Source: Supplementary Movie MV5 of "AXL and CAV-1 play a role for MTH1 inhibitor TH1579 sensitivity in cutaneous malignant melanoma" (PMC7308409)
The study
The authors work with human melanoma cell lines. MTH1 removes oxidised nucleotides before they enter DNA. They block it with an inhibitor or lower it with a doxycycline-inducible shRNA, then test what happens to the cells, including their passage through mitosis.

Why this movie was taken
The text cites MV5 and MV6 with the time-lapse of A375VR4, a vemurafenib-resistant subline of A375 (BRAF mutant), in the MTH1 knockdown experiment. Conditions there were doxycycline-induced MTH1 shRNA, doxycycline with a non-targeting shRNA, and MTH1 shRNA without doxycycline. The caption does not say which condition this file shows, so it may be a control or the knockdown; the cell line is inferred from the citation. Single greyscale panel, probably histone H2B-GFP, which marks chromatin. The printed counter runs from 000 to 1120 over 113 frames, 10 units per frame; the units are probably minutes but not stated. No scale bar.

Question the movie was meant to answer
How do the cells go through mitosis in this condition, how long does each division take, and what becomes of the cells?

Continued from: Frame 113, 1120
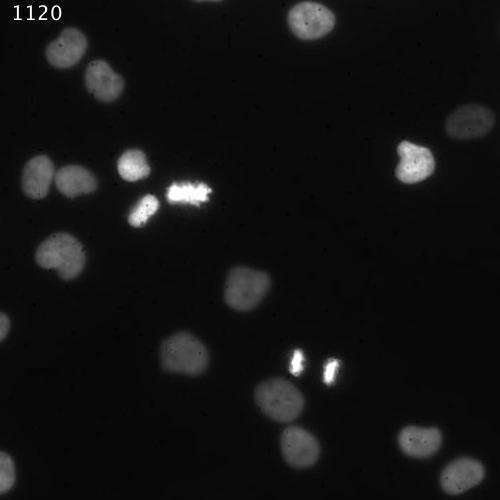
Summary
These melanoma cells, seen only through chromatin probably marked by H2B-GFP, spend most of the movie in interphase, crawling individually with decondensed chromatin. To divide, a cell condenses its chromosomes and its nuclear envelope breaks down. Spindle microtubules, unseen here, gather the chromosomes into a plate. Once the checkpoint is satisfied, separase cleaves cohesin and the sister chromatids part.

I followed nine segregations. The first cell formed a plate by 050 and had separated its chromatids by 070. Two neighbours divided almost together at 510–530, and others had separated by 590, 650 (partly out of view), 790, 880, 1090 and 1120. A further cropped cell probably segregated by 560, and two others condensed at the field edges (650, 1070) with unseen outcomes. Daughters usually regained smooth or notched interphase nuclei within about 30–60 units. Both daughters of the first division roughly doubled their chromatin signal or more and entered mitosis again, at about 1050 and 1100, roughly 970–1050 units after their birth. The second is still at metaphase when the movie ends. One cut-off cell, seen from about 560, probably died by apoptosis.

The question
The movie answers the question partly. Cells in this condition pass promptly through mitosis: breakdown to anaphase takes about 10–50 units, with no prolonged arrest in any division followed throughout. Plates form (050, 520, 770, 860, 1070) and chromatids separate (070, 530, 790, 880, 1090, 1120), without a detectable bridge, laggard or micronucleus. Where sister nuclei could be measured apart (the first, one of the paired, fourth and sixth divisions), they shared the chromatin signal equally to within a few per cent. Followed daughters survive while in view, and two re-enter mitosis (1050, 1100). The ten-unit sampling cannot rank durations finely, subtle errors would be missed, and cropped cells have uncertain outcomes. The units are probably minutes, since two other movies of the paper carry clocks that advance ten minutes per frame.

This pattern is what a control would be expected to show, but it does not identify the condition. In MV6, cited with this movie, three divisions took about 20–60 units, too few to separate the two; both lack the hours-long arrest with condensed chromosomes seen in MV4. Whether losing MTH1 alone should slow mitosis is disputed: knockout left spindles and congression normal in lung cancer cells (PMC6789014), while other work holds that MTH1 promotes microtubule polymerisation and mitotic progression (PMC9775511). An ineffective or mild knockdown therefore cannot be excluded.

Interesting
First, sister cells keep similar timing: the first division's daughters re-entered mitosis about 50 units apart after cycles of roughly 1000. They may inherit similar levels of cell-cycle regulators; in intestinal organoids, sisters also behave alike in whether they keep proliferating (PMC9708068). The timing is clear, but it rests on one proven pair. Tracking many sister and unrelated pairs with a FUCCI reporter would test it.

Second, nuclear notches come and go in interphase, and deeply notched nuclei condensed into arches at entry (840, 1050), yet divided promptly. Cytoskeletal or centrosomal pressure may bend the nucleus. I am fairly confident the outlines change, but not of the cause, because nuclei also turn. One angular nucleus kept its shape for hundreds of units, so not every deformity is transient. Three-dimensional imaging of lamin, centrosomes and actin, with myosin inhibition, would separate these.

Third, one daughter sometimes stays narrower and brighter than its sister after segregation (130, 910, 1120), then nearly catches up in the first and seventh divisions. In the first, both carried equal total signal, so the difference is compaction rather than chromatin content. Nuclear import or expansion may differ between sisters, but orientation could explain it; confidence is low. Volume imaging with an import reporter would test this.

